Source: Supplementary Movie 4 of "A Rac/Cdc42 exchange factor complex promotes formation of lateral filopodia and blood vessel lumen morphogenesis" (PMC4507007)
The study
The authors grow human umbilical vein endothelial cells (HUVEC) on a confluent layer of human dermal fibroblasts, where they form vessel-like tubules, and use RNA interference to test what Rho-family GTPases and their activators (GEFs) do in this culture model of angiogenesis.

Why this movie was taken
It is the knockdown half of a pair; Supplementary Movie 3 is the control, with an empty EGFP lentivirus. Here the HUVEC carry a lentivirus giving EGFP and a short hairpin RNA (shRNA1) against DOCK4, a GEF for Rac1. Green is EGFP, which marks the infected endothelial cells; the fibroblasts carry no label. Single panel, live time-lapse microscopy, begun 4 days after seeding on the fibroblasts. One frame per hour; the printed clock runs from 00:00:00 to 36:00:00 (the caption says 35 h and 36 frames, the file has 37). No scale bar is seen in the frames supplied.

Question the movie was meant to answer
How do the shape and extent of endothelial tubules change over time when DOCK4 is depleted?

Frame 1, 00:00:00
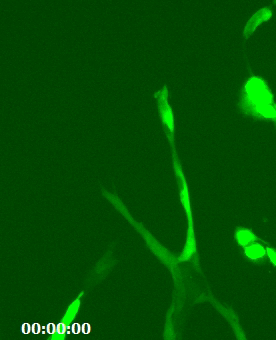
Endothelial cells co-cultured with fibroblasts link end to end into vessel-like cords. The fibroblasts, unlabelled here, supply matrix and growth factors. In angiogenesis generally, leading cells extend actin-rich protrusions and pull forward while followers stay attached through cell-cell junctions; new sprouts also emerge from the sides of existing tubules, and neighbours may meet and fuse. Rac1, once loaded with GTP by a GEF such as DOCK4, promotes the branched actin assembly behind many of these protrusions. Depleting DOCK4 therefore asks which steps need this activator: extension, branching, fusion or maintenance.

Four days after seeding, the HUVEC have already built a branched tubule, so early assembly did not fail outright. Several arms meet at a junction where thin cytoplasm spans the gap between them, probably a spread cell or a web left by joining branches. Two arms end freely, one in a small, ragged tip and the other in fine projections, so protrusion is not abolished. Nearby are a separate elongated cell or cord and compact, rounded cells that may be poorly spread or clustered. EGFP differs greatly between cells, reporting uneven vector expression rather than measured DOCK4 loss. One frame cannot show whether the tips are advancing, stalled or retracting.

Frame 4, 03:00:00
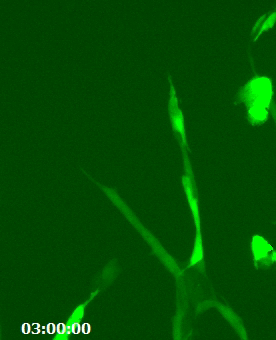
The tubule's two free arms are extending, so these EGFP-positive cells can still protrude and elongate after three hours. The upper tip cell turns its ragged front into a brief fork, then a single tapered process, while the other arm replaces its fine projections with one longer leading process. Both advance relative to the junction, even allowing for a shared drift of the field. Narrowing to a single process may reflect actin bundling and reduced lateral, Rac1-driven spreading, but neither activity is measured and normal tip cells also switch shape.

Behind the upper tip, a brighter follower sends a slender process beside its dimmer neighbour by two hours, then blunts and draws it back by three. Cells therefore still probe and shift along one another within an intact cord, and this process has not become a side branch. The separate bright cell now reaches toward its faint neighbour; contact is uncertain. Three hours is too short to call branching defective.

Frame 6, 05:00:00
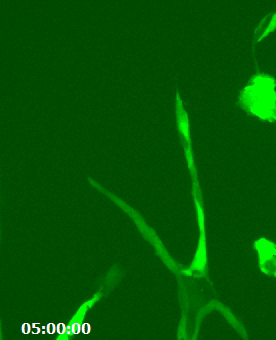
The tubule has switched from extending to remodelling in place: both free tips lose ground while cells behind them rearrange. The upper tip cell stays tapered but draws back toward the junction by more than the field drifts. The other arm's thin leading process thickens and shortens slightly, and its bulge shifts toward the junction. Cytoplasm has probably redistributed along this arm, perhaps with actomyosin pulling against weak front adhesion. Tip cells normally pause and retract too, so this does not yet show a DOCK4 effect.

Within the upper cord, the bright follower keeps withdrawing toward the base, while a bright strand now trails rearward from the tip cell along the dimmer cell between them. The cells are therefore sliding along one another without advancing the arm, although the strand could include cytoplasm left behind by the follower. At the junction, the bright basal cell broadens a thin process into a bridge toward the other arm, probably reinforcing their connection. The lower arched branch also grows a longer limb. Protrusion therefore continues within the network, and the nearby rounded cluster still changes its outline, although neither free arm advances.

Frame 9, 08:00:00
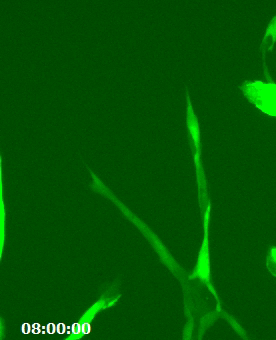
The tubule makes a new internal connection and one arm resumes extending. The bright basal cell turns its thin downward thread into a thick process that reaches the lower arched branch by about seven hours. The arch then forms a peak where they meet, probably because adhesion lets the process pull on it, although EGFP cannot show whether junctions have formed or overlap alone explains the contact. The same cell's bridge to the other arm shrinks to a stub, so the reinforcement I suggested earlier was transient; the cell may be redirecting its cytoplasm.

The dimmer free arm first puts out a side spur, then a broad forked front, and finally a fine leading process beside a blunt lobe. It advances beyond its earlier reach, so its retraction was a pause and these cells still spread and branch locally. The upper arm roughly holds its length while the boundary between its bright and dim cells sharpens and narrows, suggesting local rearrangement or tension. Early contact formation thus persists after DOCK4 targeting, though residual DOCK4 is unknown.

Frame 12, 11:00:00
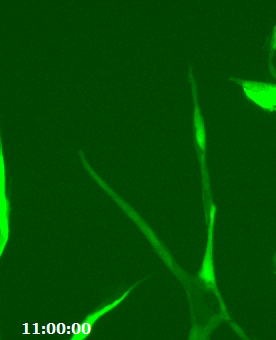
The endothelial cells are converting broad or branched fronts into single long processes: they extend, but side protrusions do not last. On the dimmer free arm, the side lobe ends up behind a fine leading process at nine hours, then is absorbed by ten. The arm becomes a smooth, even cord with little net gain in length. The upper tip cell pushes a thin, slightly frayed process forward while its body barely moves, so this is protrusion more than whole-cell migration. Its bright follower reaches forward and forks at ten hours, then retracts to about where it began.

The separate bright cell replaces its ragged front with a long taper pointing toward the tubule, without contact. The basal cell's new link to the arch proves unstable: its process thins and ends short of the arch at nine and ten hours, while the arch rounds off again, then it reaches the arch once more at 11 hours. The first contact was therefore probably weak, and a second attempt was needed. Two lower limbs draw together, tightening the loop.

Short-lived side protrusions would fit reduced Rac1-driven actin branching, but alignment along fibroblasts or matrix could also favour single processes; the control is needed to judge.

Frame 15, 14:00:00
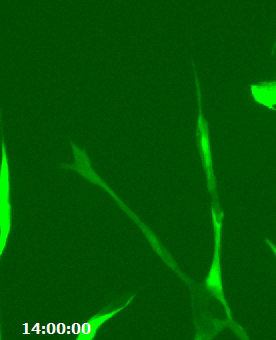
The dimmer arm reverses its earlier streamlining: its smooth tip splits into a fine process and a side lobe within an hour, then spreads into a broad, two-pronged front by 14 hours. The front advances modestly relative to the junction while the stalk behind it narrows, probably as cytoplasm moves forward and the arm comes under tension. This weakens my suggestion that these cells favour single processes. Whatever DOCK4 remains, or another Rac1 GEF, could support this spreading, though this fork may collapse as the last did.

The upper tip cell lengthens its leading process slightly, but its brighter body elongates back toward the follower, so the tip is not hauling the cell forward. The follower loses some reach, then forks along its dim neighbour, still probing within the cord.

Outside the tubule, the separate bright cell draws its taper back, widening the gap it seemed to be closing, and the compact cluster loses its pointed projection. Local protrusion persists, but little of it becomes lasting new network.

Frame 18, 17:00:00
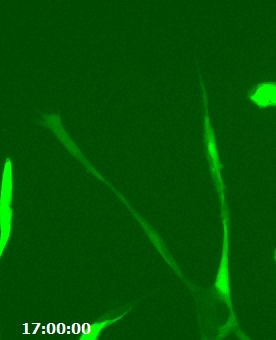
The dimmer arm now makes its clearest sustained advance, choosing one prong of its fork and extending along it. By 15 hours the forward prong has lengthened while the other lags as a rear corner, and an hour later that corner has merged into the shaft. By 17 hours a fresh, broad and frayed front has formed at the tip. The arm gains roughly a fifth of its length from the junction and its mid-stalk thins, probably because a gripping front stretches the cell. The fork did collapse, but into forward growth rather than retreat, so spreading can serve elongation without leaving a branch.

The upper arm lengthens only slightly. Its follower closes its fork into a smooth taper, again without branching, and stays joined to the arch.

Outside the tubule, an elongated bright cell loses its long taper abruptly in the last hour and ends bluntly, probably after adhesion failed. The faint process near the lower bright cell extends toward the tubule without clear contact.

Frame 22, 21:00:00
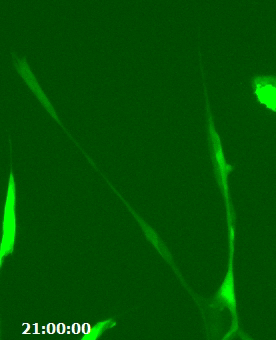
The dimmer arm accelerates: its front pulls away from the junction while the stalk behind is drawn into a thread, and the arm ends about a third longer. At 18 hours the front spreads and throws out a side spur; by 19 hours the spur lags as a rear corner, and by 20 it is absorbed. This repeats the earlier cycle of forking and forward growth. The thickened front advances while a second swelling stays near the base, so this is probably a leading cell and follower separating, or one cell being stretched. The thread remains continuous, but such thinning could precede breakage.

The upper tip cell lengthens a very fine process while its body lags, and a small side bud persists without becoming a branch. The basal cell gathers near the junction, leaving a narrow beaded process ahead.

The blunted separate cell regrows a taper within an hour, whereas the lower bright cell shortens. By 20 hours the compact cluster shows a dim, sheet-like margin, suggesting broad spreading also survives. Elongation clearly continues; lasting side branches do not appear.

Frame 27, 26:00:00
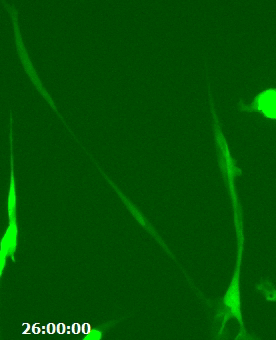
The dimmer arm keeps elongating as its cells move in file: the second swelling leaves the junction and follows the advancing front, gaining slightly on the leader's cell body, so the thread between them neither breaks nor stretches further. This favours a leader with a follower over one cell being stretched. The front forks narrowly and turns, perhaps following fibroblasts or matrix, and by 26 hours reaches the field edge, so any further gain may be hidden.

The upper arm instead retracts its fine process slightly beyond the drift. Its side bud broadens and gains a second point, outlasting earlier spurs but still not a branch, while bright cytoplasm stretches along the cord. From 23 hours the basal cell grows a new downward limb and the web beside it shrinks, so the junction is still remodelling.

Outside, the cluster loses its sheet-like margin, rounds up, then sends a short process toward the tubule, so its spreading was transient. The elongated bright cell that had blunted earlier loses its taper and regrows it longer. Protrusion remains active, but only one arm turns it into lasting length.

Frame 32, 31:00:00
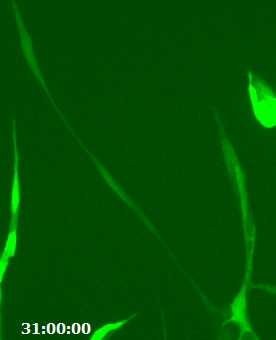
The two arms now diverge: the dimmer one keeps moving outward in file, while the upper one withdraws. The dimmer arm's follower travels more than twice as far from the junction as its leader's visible body does, so the gap between them closes by about 15% and the follower's own tail is drawn into a long thread. A follower that catches up is probably migrating itself, not only being towed. The front lies outside the field.

The upper tip cell loses its fine process, mostly from 29 hours, by far more than drift explains. The bright cytoplasm behind it also slides back and the side bud is absorbed by 29 hours, so that bud failed as a branch. Weak front adhesion or contraction could explain this, as could normal pausing. Lower down, the cord opens small dim gaps, probably between overlapping strands; a lumen cannot be inferred.

A ragged neighbour beside the basal cell narrows into a process that appears to meet the cord by 31 hours. A very faint thread already spans the gap from about 28 hours, so a fine process probably made contact first and then thickened, a possible new connection by contact rather than sprouting. The elongated bright cell again retracts and regrows its taper. New contacts remain possible, but protrusions still rarely become stable branches.

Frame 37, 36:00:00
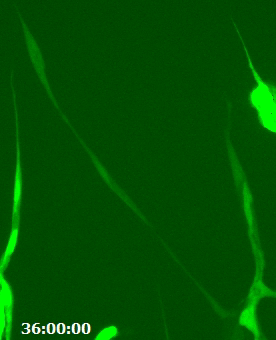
The dimmer arm stops extending because its leader stalls and then slips back. Relative to the junction, the leader's body holds until about 33 hours and then loses a little ground, and its tip comes back into view. Its follower moves outward mostly before 33 hours, so the gap keeps closing. The link between them thins almost to nothing around 34 to 35 hours as the leader's rear gathers into a ragged edge, then thickens again. By 36 hours the weakest point lies behind the follower instead, where its trailing thread almost disappears, so the pair may be close to losing its tie to the network; a thread too dim to see is possible.

The upper arm regrows a fine process, starting as a faint second prong at 32 hours, so its withdrawal was partly a pause. At its base, the neighbour's thin contact broadens into a triangular junction, supporting a lasting connection. The cord's gaps close, which argues against a stable lumen.

Outside, the elongated cord lengthens steadily as another bright cell enters behind it, and the cluster throws out a long process within an hour that persists. The lower bright cell loses its taper and stays blunt.

Over 36 hours these cells elongate and join, but no free side sprout lasts. Attributing that to DOCK4 loss requires the control.

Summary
Endothelial cells on fibroblasts build cords by extending processes, moving in file and joining on contact. Rac1, activated by GEFs such as DOCK4 (PMC11102446), can drive the actin assembly behind such protrusions. The tubule is already branched at 0 h. After brief extension and withdrawal, a basal cell's process reaches the lower arch at 7–8 h, falls short of it at 9–10 h and rejoins it from 11 h. The dimmer arm repeatedly forks, as at 14 h, then keeps one direction while the other prong is absorbed. It advances strongly from 15 h. Leader and follower move in file until the arm nears the field edge at 26 h; the follower then steadily gains on its leader. By 36 h the leader has stalled and slipped back slightly, and the arm is more than three times its starting length. The upper arm extends a fine process until it is nearly half as long again (21–24 h), then withdraws, mostly from 29 h, and partly recovers, ending about a fifth longer than it began. A side bud on it lasts about 12 h, from 17 h, and is absorbed by 29 h, whereas a neighbour's contact broadens into a triangular junction by 36 h.

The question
Partly answered. In the DOCK4-shRNA culture, tubules still elongate, thin and remodel. One arm more than triples in length (0, 14, 26 and 36 h), while the other gains length and then loses most of it. Forks and side buds form, but none becomes a lasting free side branch (14, 26 and 36 h). Contact between cells does produce connections (11 and 36 h). The shape is therefore increasingly long and slender, with few stable branches. The paired control, Supplementary Movie 3, behaves differently: a broad protrusion leaves the side of a cord at about 6 h, is a thick branch by 12–15 h and persists to 35 h, and a second side branch forms from about 27 h and lasts. One control spur, however, is absorbed near 29 h, so losing side protrusions is not unique to the knockdown. The comparison fits a defect in stabilising lateral protrusions while extension and joining survive. It remains one field per condition, with no measured knockdown and with network extending out of view. Nor can EGFP show lumens.

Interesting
The longest-growing arm is among the dimmest. If EGFP tracks shRNA dose, its cells may retain more DOCK4. I am unsure, because a bright cord outside the tubule also lengthens by 36 h. Staining DOCK4 cell by cell, and mixing differently labelled control and knockdown cells, would test this.

Forks turn into forward growth instead of branches (14 to 17 h, and again by 20 h). One front may win a competition for actin or adhesion, perhaps guided by fibroblasts. The repeated sequence is clear; its cause is not. Rac1 biosensors, labelled fibroblasts and a DOCK4 rescue could separate these explanations.

Leader and follower stay linked by a long thread, yet the follower gains on its leader: the gap between their bodies shrinks by about a quarter from 26 to 36 h, before and after the leader stalls. The follower may therefore migrate actively and not simply be towed. At 36 h the thread behind it has almost vanished, so the pair may be about to leave the network. I am moderately confident they are two cells. Nuclear and VE-cadherin labels would confirm this, and laser-cutting the thread would test whether the follower depends on pull.

